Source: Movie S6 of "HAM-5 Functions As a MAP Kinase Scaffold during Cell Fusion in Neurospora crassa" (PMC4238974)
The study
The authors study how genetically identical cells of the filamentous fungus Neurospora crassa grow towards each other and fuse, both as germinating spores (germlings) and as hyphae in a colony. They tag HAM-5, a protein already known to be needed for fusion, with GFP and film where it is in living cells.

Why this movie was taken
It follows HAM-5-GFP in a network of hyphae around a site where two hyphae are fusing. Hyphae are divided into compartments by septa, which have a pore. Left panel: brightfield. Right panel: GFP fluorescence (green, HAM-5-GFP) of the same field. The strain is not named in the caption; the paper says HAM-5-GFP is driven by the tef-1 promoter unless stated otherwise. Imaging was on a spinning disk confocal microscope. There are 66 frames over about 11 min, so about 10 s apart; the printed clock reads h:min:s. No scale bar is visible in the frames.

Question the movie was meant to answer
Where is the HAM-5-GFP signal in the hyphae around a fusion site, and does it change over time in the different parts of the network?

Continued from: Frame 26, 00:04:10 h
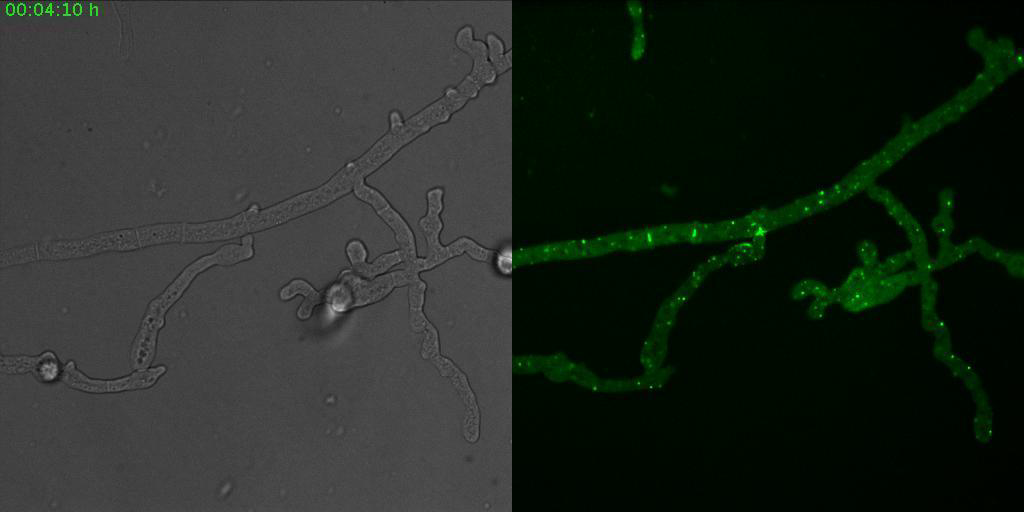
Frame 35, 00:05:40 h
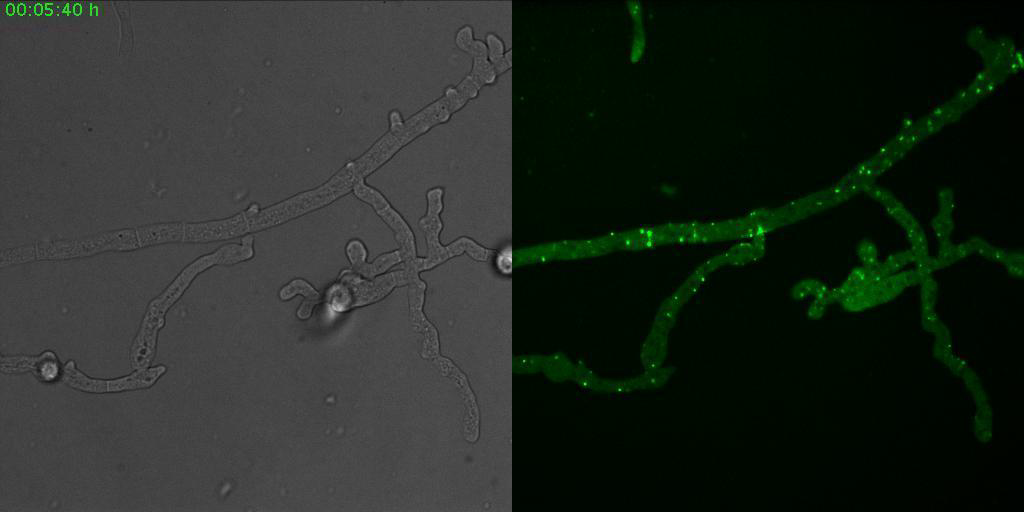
HAM-5 assemblies now return to the trunk past the side branch, the last stretch to clear. A few appear near the branch by 4:20; by 5:00 they are spread along it, and they stay numerous and bright through 5:40. Its diffuse signal falls by about a quarter meanwhile, so the puncta probably form from the local pool. The stretch between the bridge and the branch is richest around 4:40–5:10 and then thins. Brightfield shows a septum just before the branch, so these are separate compartments. Loss and return have thus both run from beyond the bridge toward the far end, consistent with a staggered cycle. However, the bright puncta before the branch lie closer to it at 4:20 and 4:40, so my 4:10 case against transport was too strong.

In the swollen cell, the curled branches are rich in puncta at 4:40–5:00 and keep several at 5:40, while the body is largely diffuse. Beyond the bridge, the trunk keeps its puncta, and the septal lines brighten to about 4:50, with coarse puncta gathered there.

HAM-5 persists at the fusion contact, while the arc in the rising hypha fades after 5:00. The hyphae around the contact do not visibly grow, but the separate hypha at the upper edge slowly extends its tip.

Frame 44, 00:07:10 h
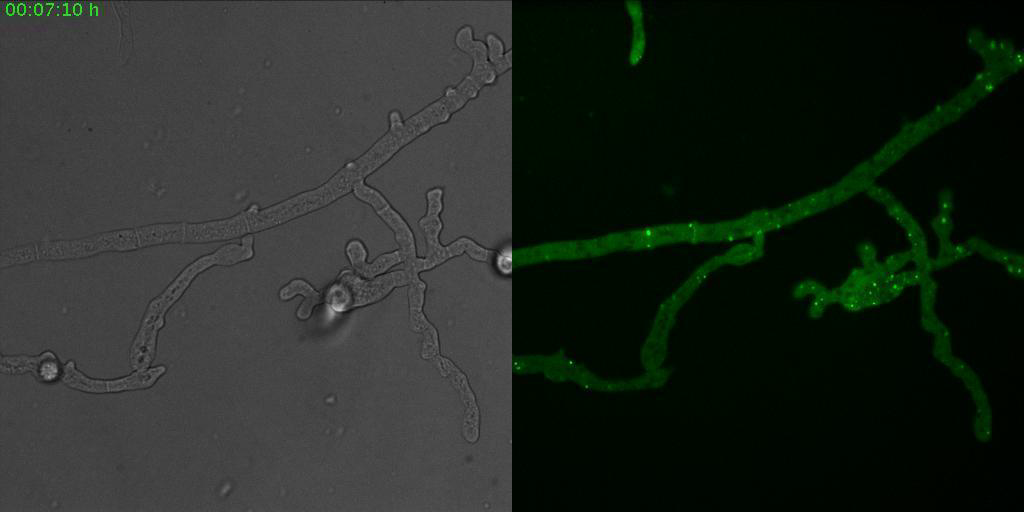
HAM-5 disperses along the trunk for a second time while it reassembles in the swollen cell. Beyond the bridge, bright puncta hold until about 6:20, thin by 6:40 and are largely gone at 7:10. Past the side branch, puncta thin first near the branch from 6:10, and by 7:10 few remain, mostly toward the far end. The rising hypha also loses most of its puncta, so the two fusion partners clear in step. The swollen cell's body, diffuse until about 6:10, regains puncta by 6:40 and has many by 7:00. Opposite changes argue against bleaching and strengthen the case for repeated assembly and dispersal, minutes long and out of step. However, the stretches beyond the bridge and past the branch now clear almost together, so the fixed order I inferred along the trunk is not reproduced.

At the fusion contact, HAM-5 stays bright to 6:20, then fades with the trunk beyond the bridge and the rising hypha. That pool may share the cycle of both partners. Septal HAM-5 weakens too: the line nearer the bridge loses about half its strength from 6:10, and the farther one dims near 6:50 and partly recovers. No fixed pool is evident at either site. The upper-edge hypha extends slightly; the network hyphae do not visibly grow.

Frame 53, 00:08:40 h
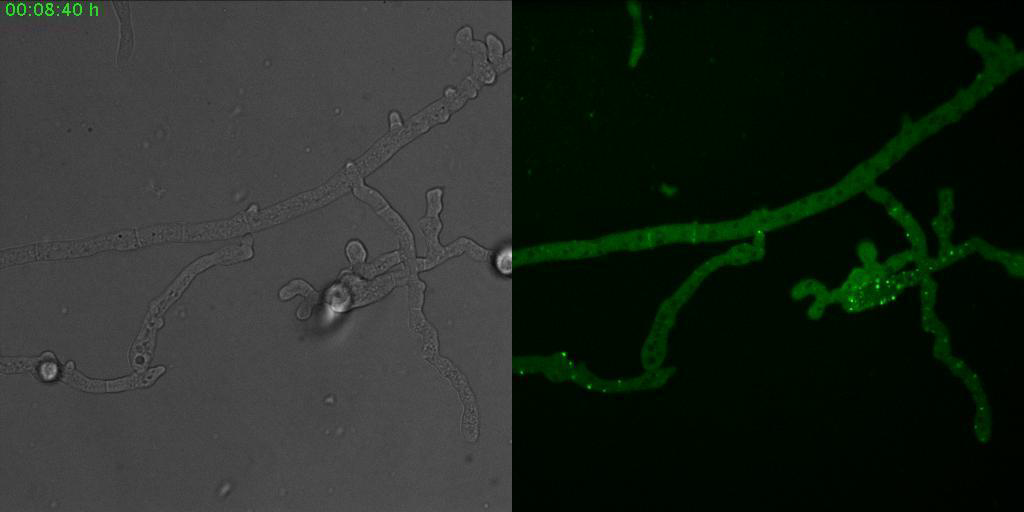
HAM-5 is now dispersed along almost the whole trunk, while the swollen cell keeps its assemblies. Between the bridge and the side branch, puncta are briefly clearer at 7:20, a few bright ones remain at 7:40, and the stretch is nearly diffuse from 8:00. Past the branch, the remaining puncta thin toward the far end and are almost gone by 8:40. The swollen cell's body stays rich in bright puncta, but its curled branches lose most of theirs by 8:00, so control may be local even within one cell. The focus shifts at 7:30–7:40 and could hide some spots, but the continued contrast suggests real differences in assembly.

At the fusion contact, HAM-5 is weakest around 7:30. A spot then sits on the trunk side, just beside the bridge, until 7:50; from 8:00 a compact spot lies about a quarter of a trunk width away, at the tip of the bridge, and persists while the trunk and most of the rising hypha are diffuse. The spot may have shifted into the contact or formed there anew; either way HAM-5 is retained locally. The septal lines are also weaker, but the focus shift makes the size of that change uncertain. The upper-edge hypha extends a little farther; no other growth is visible.

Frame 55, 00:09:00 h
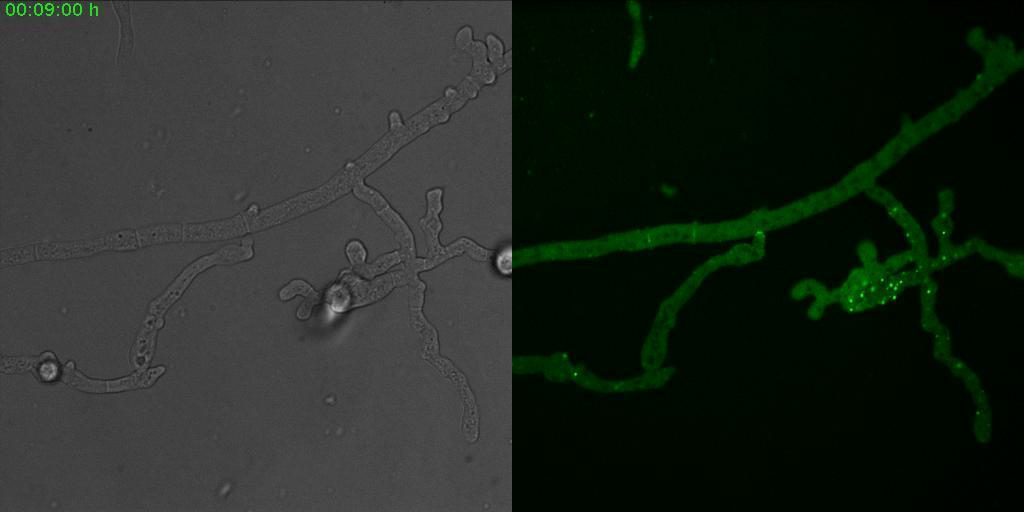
HAM-5 is accumulating at the fusion contact while the trunk it touches stays dispersed. The compact spot at the contact widens by 8:50 into a small cap that persists at 9:00, with weaker signal along the bridge below it. The trunk remains almost evenly diffuse on both sides of the contact, which supports local recruitment rather than a compartment-wide wave of assembly. The cap appears to fill the tip of the bridge, so this HAM-5 probably belongs mainly to the rising hypha, rather than to the trunk side as I first placed it, though the resolution cannot settle this.

The swollen cell keeps its bright puncta, which only rearrange. The short upright branch beyond it gains a bright punctum at 8:50 and has several by 9:00, through local assembly or delivery. Meanwhile, the hypha at the base of the rising one loses some puncta, so compartments remain out of step. The septal lines persist in the trunk, and no growth is visible.

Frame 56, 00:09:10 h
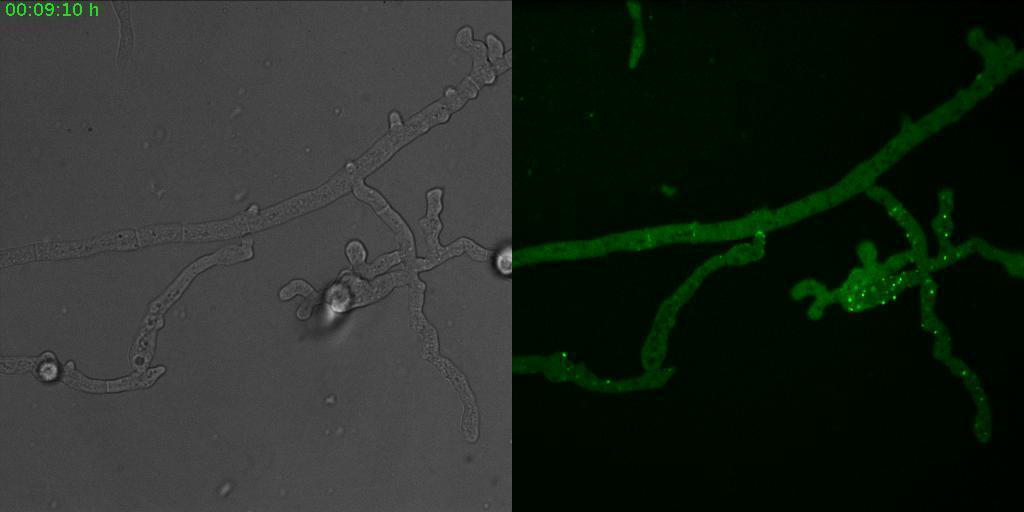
HAM-5 stays concentrated at the fusion contact, where the small cap at the tip of the bridge neither spreads nor fades, and fine puncta remain along the bridge just below it. Because the adjoining trunk and most of the rising hypha are still nearly diffuse, this continues to favour local retention or recruitment over a compartment-wide wave of assembly.

Beyond the bridge, HAM-5 at the two septa becomes slightly more distinct and beaded, with a few fine puncta beside the farther one. This could be the first sign of another round of assembly there, but the change is small and a slight depth shift could produce it.

In the swollen cell, several bright puncta keep nearly the same positions while others shift or dim. Some assemblies are therefore probably tethered or slow-moving rather than carried by bulk flow over this interval. The short upright branch keeps the puncta it gained by 9:00, so that change was not a passing flicker. No growth is visible.

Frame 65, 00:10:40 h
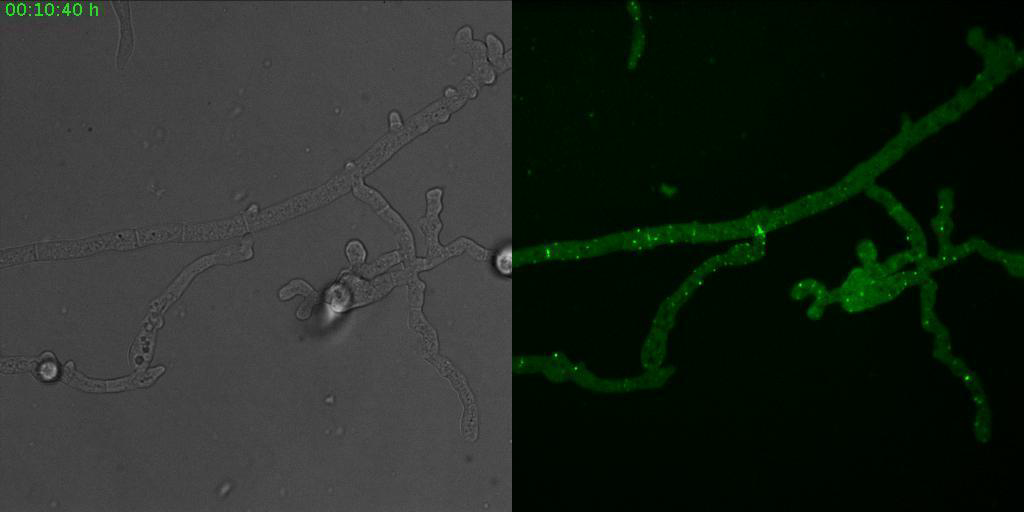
HAM-5 is assembling in the trunk for a second time while it disperses from the swollen cell's body. Beyond the bridge, puncta build from about 9:40–10:00 and are numerous by 10:40, with bright septal lines. Fine puncta then appear between the bridge and side branch, while the trunk past the branch stays diffuse. The return therefore starts at the same end as before, about 6.5 min after the return near 3:20. This supports a repeating, minutes-long cycle, probably driven by local MAK-2 signalling, although two rounds cannot establish a period.

The swollen cell's body keeps bright puncta to 9:40 and is largely diffuse by 10:40, whereas its curled branches regain theirs from 10:20, so control differs even within this cell.

The rising hypha gains puncta near the contact by 9:40, and the contact's HAM-5 intensifies into a wedge reaching the trunk. Recruitment there preceded assembly in both partners, but now coincides with it. Whether both partners or the adjacent septum contribute remains unresolved. No growth is visible.

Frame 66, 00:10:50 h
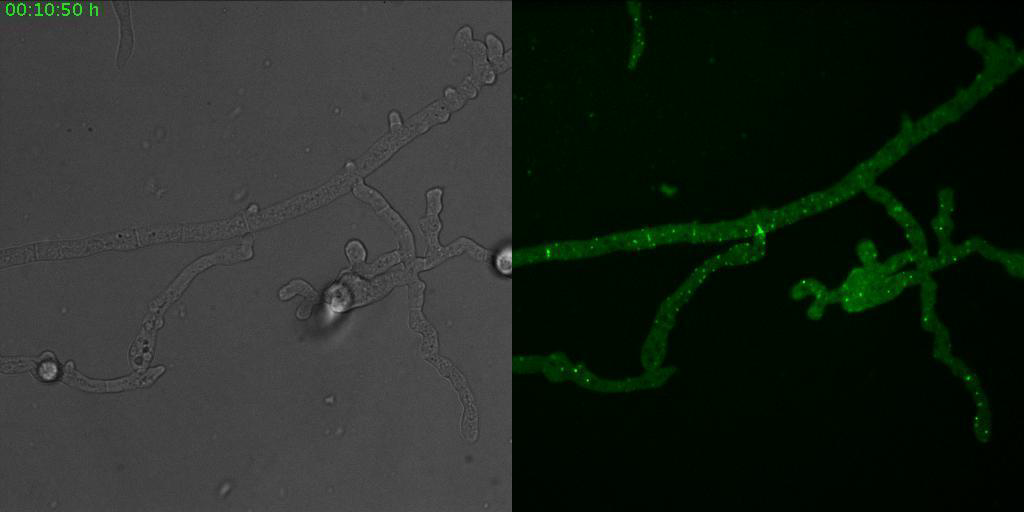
HAM-5 assembly is now spreading through the trunk between the bridge and the side branch. The fine puncta there at 10:40 become more numerous and distinct within 10 s and reach almost to the branch base, with only a few faint ones past it. Because many spots appear along the whole stretch at once, local assembly is more likely than carriage of a few particles, though a small depth shift could exaggerate the gain. This second return again begins beyond the bridge and reaches this stretch next, as in the first round, consistent with a staggered cycle, probably MAK-2-driven.

The swollen cell's body stays mostly diffuse, and its few bright puncta hold nearly the same positions, so they are probably tethered. In the side branch, HAM-5 brightens at one spot near the trunk, perhaps at a septum.

At the contact, the HAM-5 wedge persists, as do the septal lines beyond the bridge. No growth is visible.

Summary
*Neurospora* hyphae fuse to share cytoplasm, and other work shows HAM-5 is a scaffold of the MAK-2 MAP kinase pathway (PMC4239118). Here HAM-5 switches between a diffuse cytoplasmic pool and puncta, out of step between compartments. The trunk loses its puncta first beyond the bridge (by 1:00), then between the bridge and side branch (1:30), then past the branch (2:10–2:20). They return in that order, from about 3:20 to 5:00. A second loss (6:10–8:00) is less ordered, and a second return begins beyond the bridge at about 9:30, 6 to 6.5 min after the first, and reaches the middle stretch by 10:50. The diffuse signal falls as puncta form and recovers as they go, so the two pools exchange locally. Many puncta also move along the trunk, mostly away from the bridge, so transport contributes. The rising hypha cycles in step with the trunk it contacts, while the swollen cell's body is rich in puncta at 2:00 and 8:00 but largely diffuse at 5:40 and 10:40. HAM-5 at the contact and at septa also rises and falls. The movie does not report MAK-2; in other work puncta form without it but fail to disperse. The network hyphae do not visibly grow, but a separate hypha at the upper edge extends by roughly its own width, and cytoplasmic mixing could not be judged.

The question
HAM-5 lies diffusely throughout the hyphae, in puncta, at the fusion contact and at septa, and it does change over minutes, differently in different parts. At 2:20 the trunk is nearly diffuse while the swollen cell is full of bright puncta; at 10:50 the trunk beyond and beside the bridge is punctate while that cell's body is mostly diffuse. Such opposite changes exclude bleaching as the sole cause. The contact is clear at 0:00, 3:30 and 10:50.

Septa cross the trunk at the bridge, just before the side branch, near its far branched end and at several points beyond the bridge, so the stretches that differ are separate compartments. Adjacent compartments beyond the bridge often change together, however, so septa do not always set the timing. The movie answers location and change clearly, but regular oscillation only partly: it covers about two rounds, and the focus shifts at 2:50 and 7:30–7:40 alter how strongly the contact and septa show.

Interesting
1. The rising hypha and the trunk beyond the bridge are rich in puncta together near 4:10, poor together near 8:00 and regain them together from about 9:40. Interacting germling tips alternate instead (PMC13075794), so partners may synchronise after contact. Moderately sure of the shared timing, although the 2:50 focus shift hides the rising hypha's start; unsure of the cause. Filming from before contact until cytoplasmic mixing, with a different dye in each partner, would test it.

2. HAM-5 remains or builds at the contact from 8:00 to 9:10 while both partners are nearly diffuse, so it is probably held or recruited locally. Moderately sure; a septum meets the trunk wall at the same place, and a trunk-side spot beside the bridge precedes it. Different HAM-5 colours in the partners and photobleaching the contact would test it.

3. Septal HAM-5 lines brighten with the trunk puncta (3:00–4:50) and weaken as they disperse (6:10–6:50), so the septal pool seems to follow the cycle. It could mark a pore-associated signalling site. Sure of the location, fairly sure of the change because focus was steady then, unsure of function. Z-stacks with a pore marker and a MAK-2 reporter, and an inhibitable MAK-2, would help.

